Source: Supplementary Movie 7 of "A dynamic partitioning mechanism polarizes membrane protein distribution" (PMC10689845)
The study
The authors use live imaging of Dictyostelium cells and mammalian immune cells to ask how different classes of membrane proteins are distributed over the plasma membrane while signalling is active.

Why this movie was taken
It extends the work to RAW 264.7 mouse macrophage-like cells. Cells spread on an antibody-opsonised coverslip (frustrated phagocytosis), then receive a hypotonic shock, a treatment used to induce waves on the substrate-attached (ventral) surface. The text cites this movie for cells without cytoskeletal inhibitors; a separate movie covers inhibitor-treated cells. Left panel: R(+8)-Pre, a GFP-tagged prenylated (lipid-anchored) peptide with +8 charge. Middle panel: PIP3, apparently reported by the biosensor PH-Akt-mCherry. Both are in inverted grey, so darker means more signal. Right panel: merge, R(+8)-Pre green and PIP3 magenta. The printed clock runs from 00:00 to 24:09, apparently mm:ss, over about 205 frames (about 7 s apart). Scale bar 10 µm.

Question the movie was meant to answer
How are R(+8)-Pre and PIP3 each distributed over the ventral membrane over time, and how do the two distributions relate?

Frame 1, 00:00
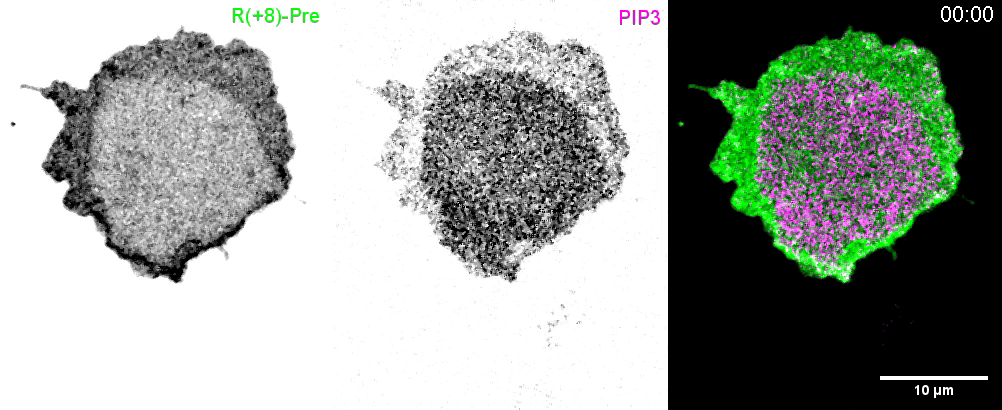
This is a RAW 264.7 macrophage trying to engulf a surface too large to swallow. Fcγ receptors on its ventral membrane bind the antibody-coated glass, and in macrophages this activates Syk and PI3K, which converts PIP2 to PIP3. PIP3 recruits PH-domain proteins and promotes Rac-driven actin assembly, while PTEN and SHIP remove it. In related excitable networks, feedback between these reactions lets active patches ignite, spread and extinguish as waves, which the hypotonic shock is meant to provoke. PH-Akt reports PIP3, but Akt also engages PI(3,4)P2, the product of SHIP (PMC6599160), which is abundant inside RAW 264.7 phagocytic waves (PMC12111861). R(+8)-Pre is anchored by its lipid, and its positive charges favour anionic inner-leaflet membrane, so it tests whether a simple lipidated peptide is also sorted between signalling states.

The membrane is already divided into two domains. PH-Akt fills a broad central region, though about a third weaker in a spot beside its middle, whereas R(+8)-Pre is roughly half as strong there as in the surrounding ruffled margin, wide on one flank and narrow on the opposite edge. The shared, fairly sharp border suggests an active centre and a less active periphery. The separation is incomplete, since both signals overlap at one marginal tip. Cytosolic PH-Akt above a thicker centre, or folded membrane at the rim, could contribute; border movement over time will help distinguish these.

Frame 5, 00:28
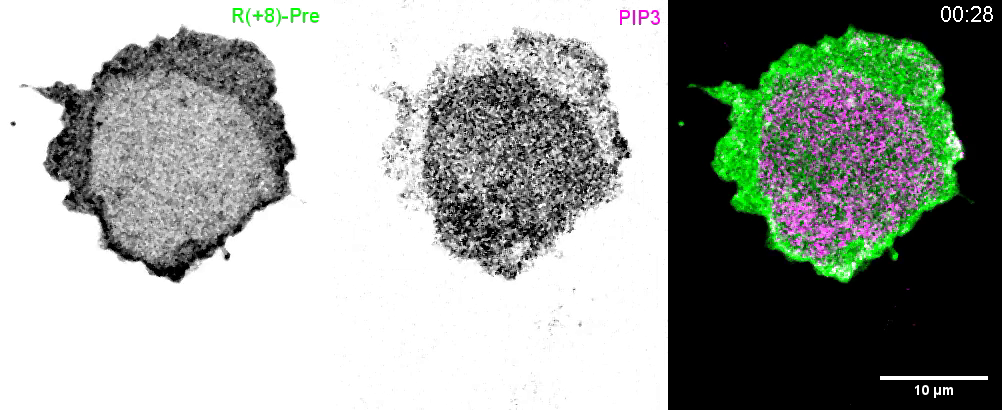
The two-domain pattern holds with almost no movement. The border between the PH-Akt-rich centre and the R(+8)-Pre-rich margin stays put for 28 s, whereas the actin rings that RAW 264.7 cells form on IgG-coated glass expand at about 2.4 µm/min (PMC12111861), which would be about 1 µm in this time. My "active centre" reading now looks premature: a thick cell body holding unbound PH-Akt, ringed by a thin lamella where upper and lower membranes both add R(+8)-Pre signal, could give the same stable border. So brief a pause does not exclude signalling either.

The clearest change is at the margin. A small PH-Akt patch builds over successive frames at one lateral edge, probably local PI3K activity in a ruffle. R(+8)-Pre strengthens there too, so the two overlap rather than exclude each other; folded membrane would raise both signals. Within the centre, PH-Akt stays slightly stronger toward the narrow-rimmed side, as it was at the start, so no new patch is igniting there.

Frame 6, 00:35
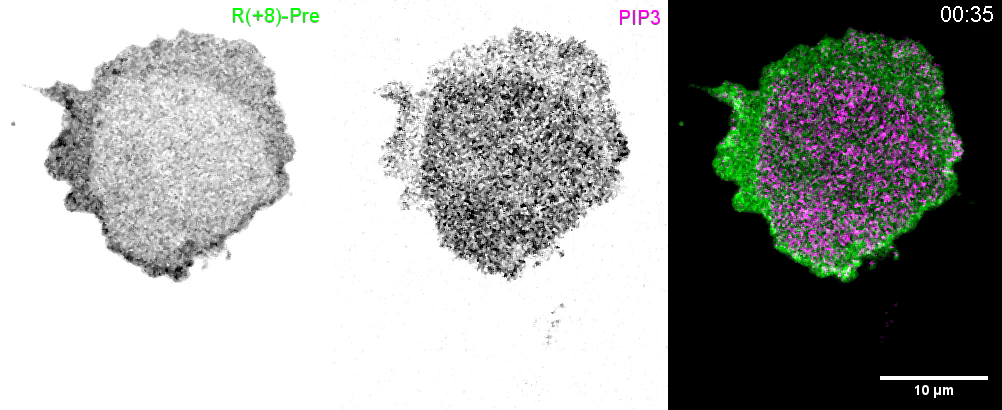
The macrophage keeps its two-domain pattern, but R(+8)-Pre drops abruptly across the cell within about 7 s. It loses about a third of its signal in the left lobe, about half in the broad upper and right-hand lamella and the adjoining part of the centre, and only a quarter at the narrow end of the centre. True sorting should move the peptide from one region to another, and no region gains it. A focus change is therefore likelier than mass release from the membrane, particularly as an off-cell speck loses more than half its signal too. The graded loss could mean that the cell tilted or partly lifted, perhaps on adding hypotonic medium, but that is a guess.

PH-Akt falls with the peptide across the centre, by about a sixth, but hardly changes in the lamella. A shared, pattern-preserving dip again fits optics better than a burst of PIP3 breakdown, and no patch ignites. The lateral-edge patch dims in both markers but stays distinct, consistent with a persisting ruffle with or without local PI3K activity. PH-Akt has not spread into the upper-right lamella where R(+8)-Pre faded most, as reciprocal sorting would require.

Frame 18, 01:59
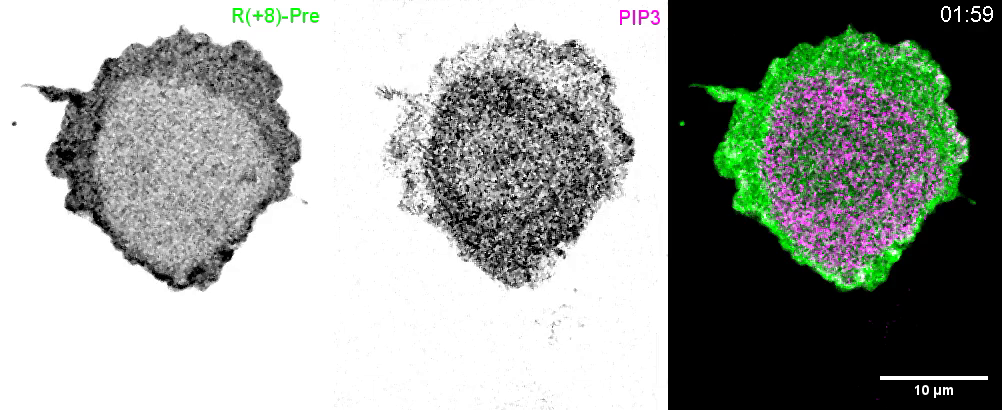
The macrophage regains most of its R(+8)-Pre signal by about 01:03, almost all of it in the centre and about 85% in the broad lamella, without net peptide redistribution. PH-Akt in the centre recovers over the same seconds, and a smaller shared dip follows at 01:24. That joint recovery supports the optical explanation and argues against lasting release from the membrane. The lamella's sharp border also returns close to its old position, so there is still no propagating wave.

Inside that border PH-Akt stays uneven. A weaker spot about 3.5 µm left of the middle, roughly a third below the rest of the centre, keeps almost the same depth and place from the start to 01:59. R(+8)-Pre is modestly higher there, by about a fifth, so the markers are weakly reciprocal inside the centre as well. PIP3 may be lower in that spot, but an overlying organelle that displaces cytosolic PH-Akt and carries some prenylated peptide on its membrane could look the same.

The lateral-edge patch stays strong until about 01:31, then weakens, suggesting that local PI3K activity subsides or the ruffle flattens. PH-Akt remains sparse in the upper-right lamella.

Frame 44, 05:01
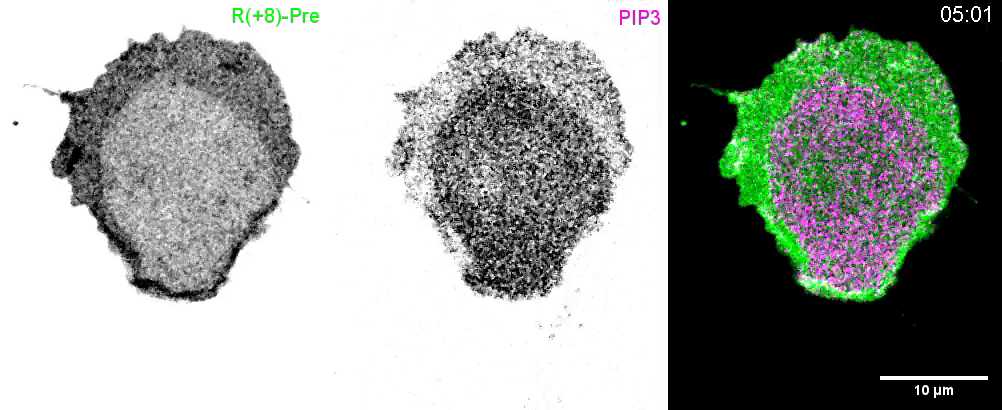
The macrophage is remodelling its shape over minutes, and the two domains move with it. The narrow-rimmed end changes from a taper to a blunt lobe by 05:01, having advanced about 1 µm while its flanks became concave. The PH-Akt-rich, R(+8)-Pre-poor centre extends into this lobe, while R(+8)-Pre stays concentrated in the thin rim around it. Local PI3K signalling could be driving the protrusion, but cell body and cytosolic PH-Akt flowing into the lobe would look the same.

Elsewhere the centre narrows slightly and the upper-right lamella widens as the border retreats inward. This coordinated shift shows that the domains are not fixed to the substrate, but it is far slower than the roughly 2.4 µm/min of RAW 264.7 phagocytic rings (PMC12111861). Both markers brighten transiently along the lobe's right edge near 04:33, again suggesting folded membrane or a local ruffle rather than exclusion.

The PH-Akt-weak spot persists left of centre, and R(+8)-Pre there now stands about 30% above the rest of the centre. This modest reciprocity would fit low PIP3, so displacement of cytosolic PH-Akt by a nucleus or organelle is no longer clearly favoured, although internal membranes carrying the peptide could also explain it.

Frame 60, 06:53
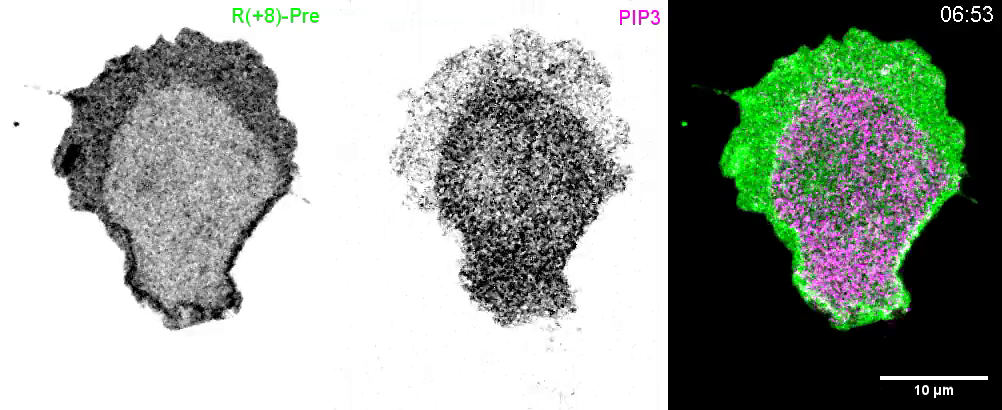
The macrophage keeps pushing out its narrow-rimmed lobe, about 2.5–3 µm further in under two minutes, while the flanks draw in to form a neck. The protrusion goes in steps. A small R(+8)-Pre-rich sheet bulges from the right corner of the tip by 06:18 and spans the tip by 06:32, leaving a darker R(+8)-Pre band near the old edge, probably folded membrane. By 06:53 the PH-Akt-rich centre has moved further into the lobe behind it.

The sheet thus forms before the centre fills it, as expected if thin, actin-driven lamella spreads first and thicker cell body follows. This weakens my idea that the centre's PIP3 drives the lobe. Even so, PH-Akt in the new sheet is stronger than in the broad upper lamella and overlaps R(+8)-Pre, so some local PI3K activity remains plausible.

The other domains hold their pattern, with no wave crossing the ventral membrane.

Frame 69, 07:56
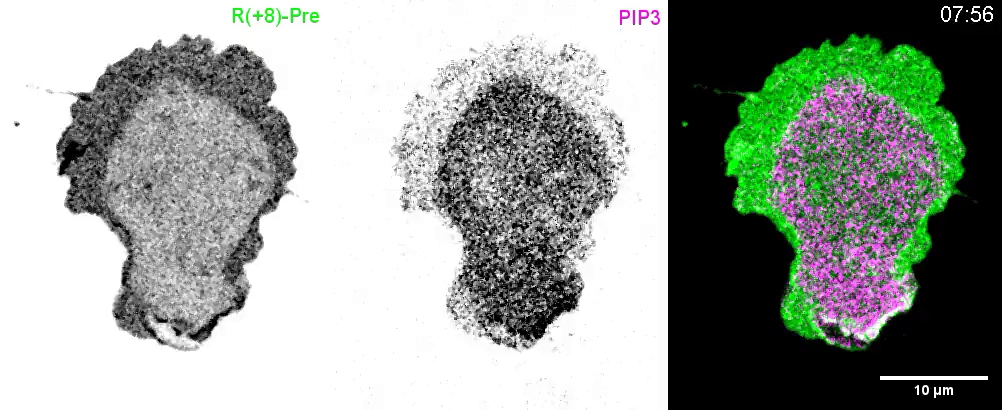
The macrophage keeps extending its lobe, by about 2 µm, while thin lamella now spreads along the flanks too. New R(+8)-Pre-rich, PH-Akt-poor sheets grow at the lobe's left corner and along the right flank, mostly after 07:14. On the right, the centre's PH-Akt-rich corner also rounds off and retreats inward. This reciprocal change repeats the original pattern, but new thin lamella and a withdrawing thick cell body would produce it as well as PIP3 loss would.

The lobe tip remodels fastest. A compact patch about 2 µm wide gains both markers by 07:28 and shrinks by 07:42. By 07:56 it is gone, and the extreme tip has little R(+8)-Pre and weakened PH-Akt. Joint rise and fall points to a ruffle folding and then lifting from the glass, rather than sorting. Along the lobe's lower-right edge, strong PH-Akt still overlaps R(+8)-Pre, so local PI3K activity there is possible but unproven. No wave leaves the lobe.

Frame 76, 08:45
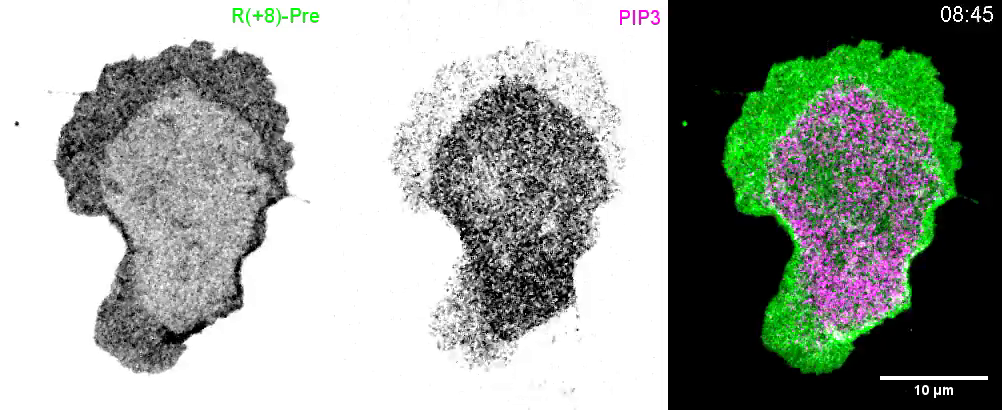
The macrophage now redirects its lobe, spreading lamella from the left corner while the opposite side retracts. The left sheet advances roughly 2 µm outward and forward, becoming a rounded, R(+8)-Pre-rich flap with sparse PH-Akt. The scalloped right-flank sheets withdraw and the lobe's lower-right edge straightens. R(+8)-Pre there is compressed into a thin, intense rim overlapping PH-Akt, as folded membrane would produce.

The R(+8)-Pre-poor tip shrinks from 08:03, becomes a small notch by 08:24 and is closed by 08:31. A compact patch of both markers remains at the junction. This fits lifted membrane pulling back or resettling as the neighbouring sheet passes, but does not prove it.

The most PH-Akt-rich part of the lobe lies behind the retracting edge, not in the advancing flap. High PIP3 is therefore not evidently required for this spreading, although low or brief PI3K activity could be missed. Complementary domains thus form in new membrane, but thickness could still explain them, and no wave appears.

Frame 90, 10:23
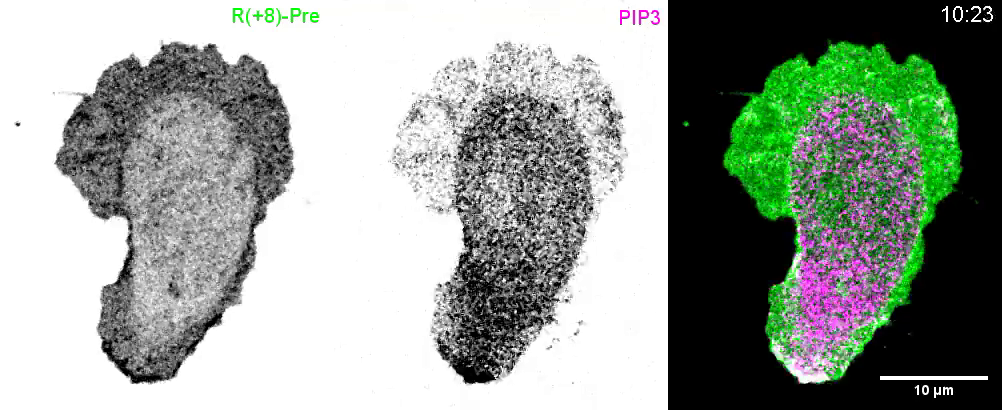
The macrophage first converts its new flap from lamella-like to centre-like, then changes state abruptly. From 08:59 PH-Akt rises across the flap and levels off by about 09:40, as R(+8)-Pre thins inside and remains in a sharp rim. The flap gains less than 1 µm, so this filling follows spreading, as if cell body is flowing in. The centre's right border retreats gradually meanwhile.

Between 10:16 and 10:23 the cell rearranges at both ends at once. The centre's left border lies up to about 2 µm farther inward, R(+8)-Pre-rich lamella takes its place, and the lamella's lower corner has spread about 1 µm. The flap has narrowed, with a compact tip patch intense in both markers, probably folded membrane with possible PI3K activity. PH-Akt is now stronger in the lobe and right lamella but weaker in the main body, where R(+8)-Pre is slightly higher.

This single step changes the outline as much as the preceding 70 s did. Either the cell contracted and shifted cytoplasm into the lobe very quickly, perhaps after an osmotic disturbance, or recording paused here, so the jump gives no reliable border speed. No front can be followed through it.

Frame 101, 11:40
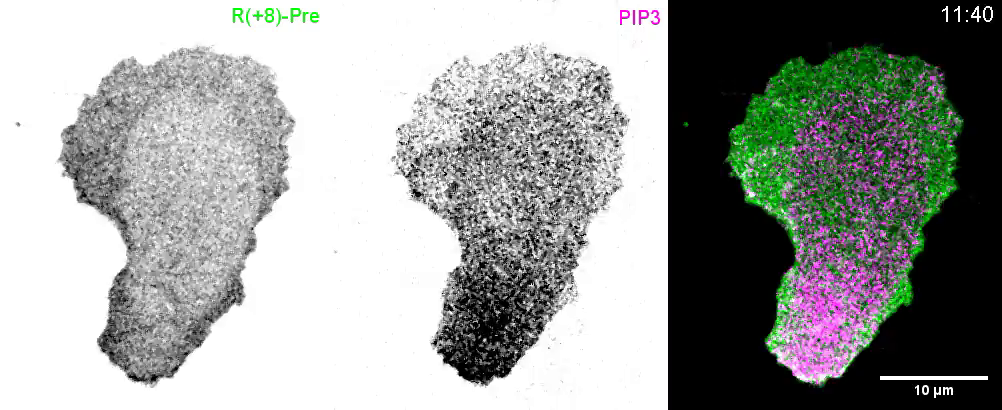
The macrophage keeps the arrangement it reached at 10:23 and loses the sharp division between its domains. By 10:30 PH-Akt is high throughout the lobe, to about 1.7 times the level in the main body, and has also risen in the broad lamella. The lobe then holds steady to 11:40 while PH-Akt in the main body falls a further 15%, so the gradient toward the lobe steepens to about twofold. PI3K activity, or cytoplasm forced into the lobe, could maintain it. Either way it is not driving net protrusion, because the tip advances only about 0.2 µm.

R(+8)-Pre fades in steps at 10:30, 11:05 and 11:40, most in the right lamella. Because it also dims in the centre, in the lobe tip and at an off-cell speck, focus drift or lifting explains much of this. The domains are no longer complementary overall: PH-Akt is highest in the lobe, yet R(+8)-Pre there is about twice its level in the main body. That overlap is hard to reconcile with PIP3 alone expelling the peptide, though a thick or folded lobe would add to both signals. The left lamella's lower corner meanwhile retracts into a smooth slope.

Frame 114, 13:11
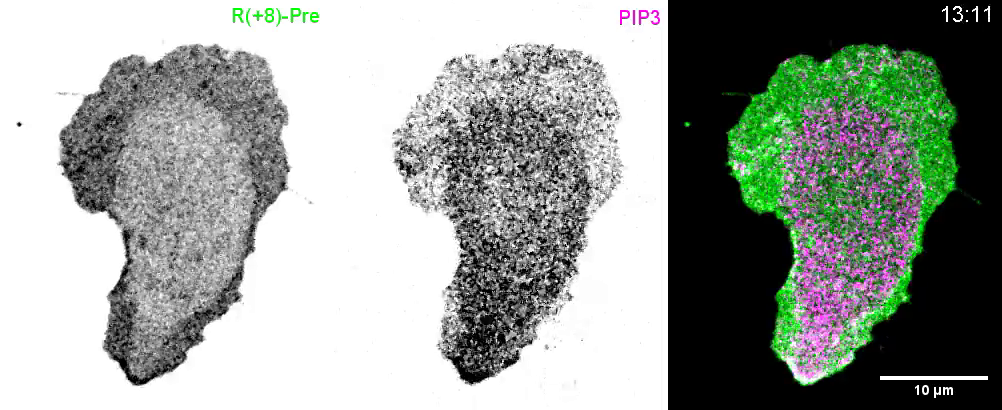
The macrophage restores much of its two-domain pattern, partly in one step. From about 12:43 R(+8)-Pre strengthens in the broad lamella, re-forming a sharp border with the centre. An off-cell speck and fine fibres beside the cell also become clearer, so improved focus contributes. Between 12:50 and 12:57, however, the outline shifts three times more than usual, PH-Akt in the lobe falls about 10% and PH-Akt in the main body rises. As at 10:23, the cell may have relaxed suddenly or recording may have paused; focus alone would not move signal from lobe to body.

Local PH-Akt changes are briefer. A right-edge patch peaks at 11:54 and is largely gone by 12:08. A left-lamella patch is strongest at 12:22, while R(+8)-Pre there goes on rising to 12:43, then both weaken, as a ruffle with or without a PI3K burst would. Neither spreads as a wave.

The narrow lobe stops advancing and tapers. PH-Akt becomes more even along the cell but stays highest in the lobe, about 1.3 times the body level, and both markers remain concentrated at the tip. This could be subsiding PI3K activity or cell body flowing back, and the fall in PH-Akt is matched by only a small R(+8)-Pre gain.

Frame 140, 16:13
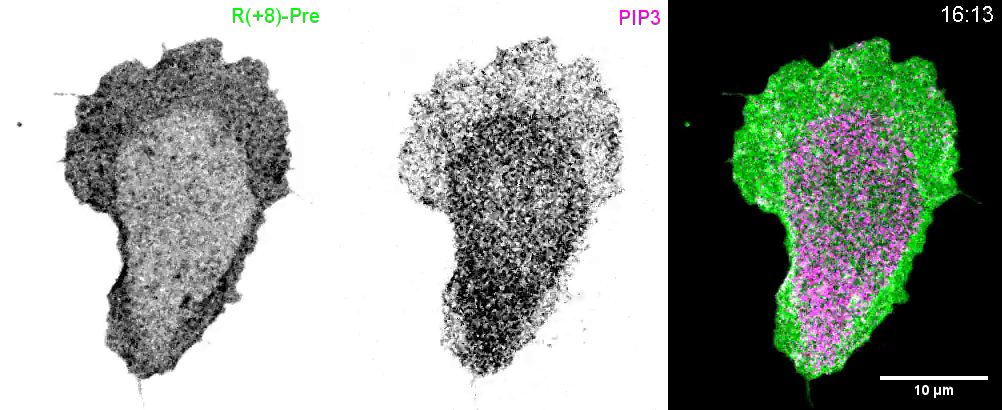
The macrophage stops extending its narrow lobe and rebuilds a PH-Akt-poor rim around it. The compact tip patch of both markers disperses, and the tip draws back slightly, leaving a fine trailing fibre by 16:13, probably a retraction fibre still stuck to the glass.

PH-Akt along the middle of the lobe stays high but first widens into the left flank, mostly between 13:53 and 14:30. It then withdraws from both sides, so by 15:10 a PH-Akt-poor strip lines the right flank and the left corner. R(+8)-Pre does not rise consistently in that strip; near the lobe's left corner it falls as PH-Akt leaves. The strip looks peptide-rich mainly relative to the centre. A weak PI3K pulse could explain the PH-Akt change, but joint rise and fall at the corner fits cell body or a fold shifting in and out better than peptide re-entry. PH-Akt in the lobe is also back near the body level by 15:00, ending the gradient without net advance.

At the broad end, the lamella's margin becomes scalloped, probably through uneven local protrusion and retraction, and the centre's front border recedes about 1–1.5 µm. Small R(+8)-Pre spots inside the lobe, visible from about 13:30, persist near its right border; they could be vesicles or membrane folds. No travelling wave appears.

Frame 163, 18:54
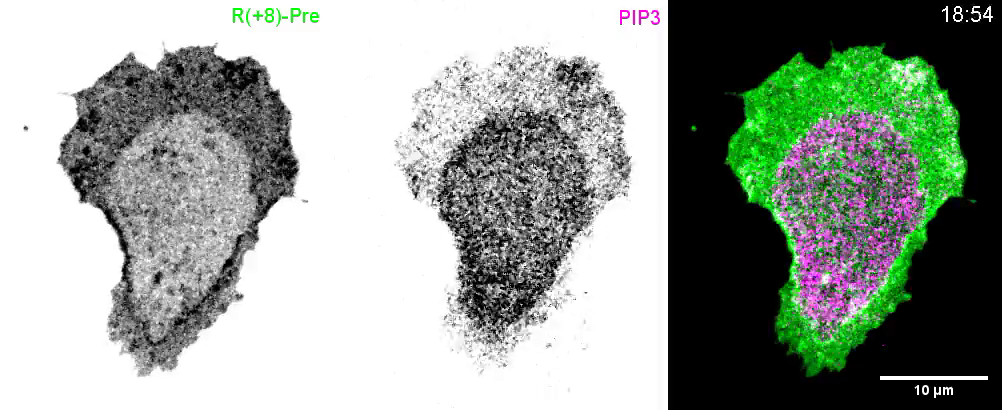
The macrophage withdraws its PH-Akt-rich centre from the narrow lobe but leaves the lamella spread on the glass. From about 16:41 to 18:54 the domain's tip recedes roughly 2.5 µm, a little over 1 µm/min, while the lobe's outer edge turns ragged but barely moves. That is about half the speed at which RAW 264.7 phagocytic rings expand (PMC12111861), so a retreating signalling border is plausible. However, the centre also rounds and widens by about 1 µm at the broad end, so cell body flowing back from the lobe would look similar.

R(+8)-Pre does not fill in as PH-Akt leaves. In the outer vacated zone PH-Akt falls by about half, yet the peptide, already about 1.5 times the body level, stays flat. It is therefore not simply set by local PIP3. R(+8)-Pre is strongest in a narrow band along the border, overlapping PH-Akt in places, perhaps where membrane folds or steps up in height.

The broad lamella fills in several scallops by local spreading. A patch of both markers at its top edge is brightest around 17:10 and fades by 17:58. Another, near the upper-right margin, appears by about 18:05 and grows to about 3 µm by 18:54. This fits a ruffle with local PI3K activity, but R(+8)-Pre is not excluded. The patch has not yet travelled as a wave.

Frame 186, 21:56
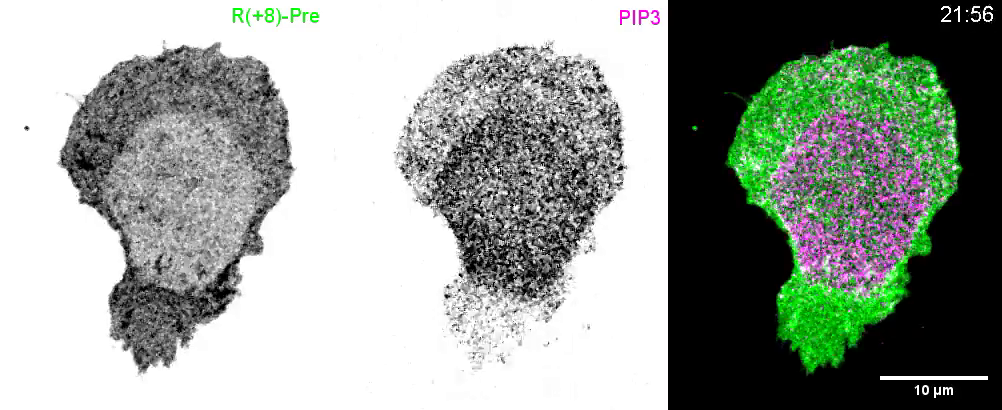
The macrophage keeps pulling its PH-Akt-rich centre out of the narrow lobe, about 4 µm in three minutes and up to about 2 µm/min before 20:40, and the centre's tapered end becomes blunt. This approaches the roughly 2.4 µm/min of RAW 264.7 phagocytic rings (PMC12111861), so a retreating PIP3 border fits as well as cell body withdrawal. The lobe left behind stays spread, though by 21:56 its tip is narrower and jagged, as if partly retracting between adhesions.

R(+8)-Pre rises modestly just outside the retreating border, but does not simply mirror PIP3. From about 20:04 to 21:42 it is weak in the lobe tip, where PH-Akt is also at its lowest, and strongest in a thin line at the border. Loss of both markers fits a sheet lifting from the glass. The peptide recovers in one step by 21:56, when PH-Akt there also rises slightly, as resettling would do.

In that same 14 s step the broad lamella fills its scallops, gains about a third more PH-Akt and loses R(+8)-Pre, while the centre does not change. The opposite peptide changes at the two ends argue against uniform defocus; tilt, or real PIP3 spread in the lamella, remains possible. The upper-right patch weakens by about 20:04, and a second brightens around 20:50, some 2 µm nearer the lateral margin, before fading. This could be two ruffles or a short-range wave.

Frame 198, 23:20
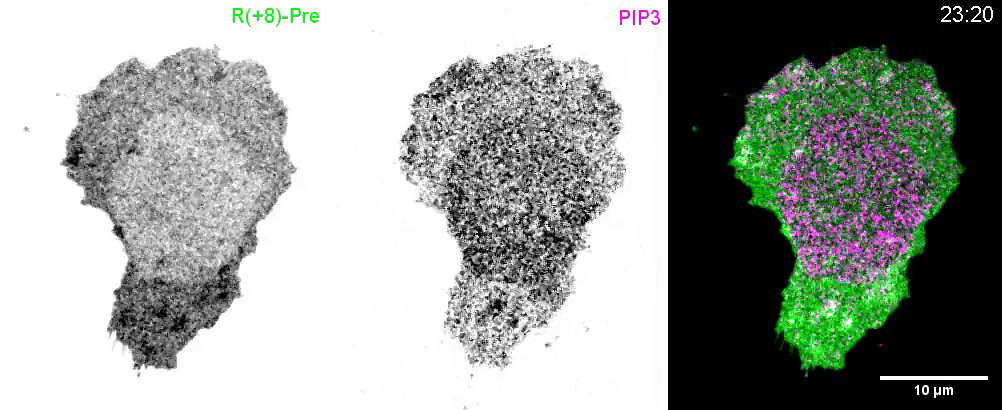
The macrophage is again blurring the division between centre and broad lamella. The shift noted at 21:56 reverses only partly: R(+8)-Pre recovers around the centre by 22:38, but PH-Akt in the lamella stays about a quarter above its earlier level. From 22:45 R(+8)-Pre fades there by about a third. PH-Akt does not rise to match, no front crosses the lamella, and R(+8)-Pre also dims in the centre and at an off-cell speck, so defocus probably explains much of the fading.

The lobe changes differently. PH-Akt across this formerly PH-Akt-poor sheet climbs about threefold from 21:56 to 23:20, while R(+8)-Pre stays high and nearly constant. By 22:59 a compact PH-Akt patch has gathered inside it, separate from the centre, and it persists at 23:20 with R(+8)-Pre slightly raised. PI3K reactivation without peptide exclusion is one reading; a thickening sheet with ventral folds is another, although flow from the centre explains an isolated patch less well. It has not travelled as a wave.

The lobe's right flank spreads about 1 µm, mostly after 23:06, partly filling the notch below the neck, without tip advance.

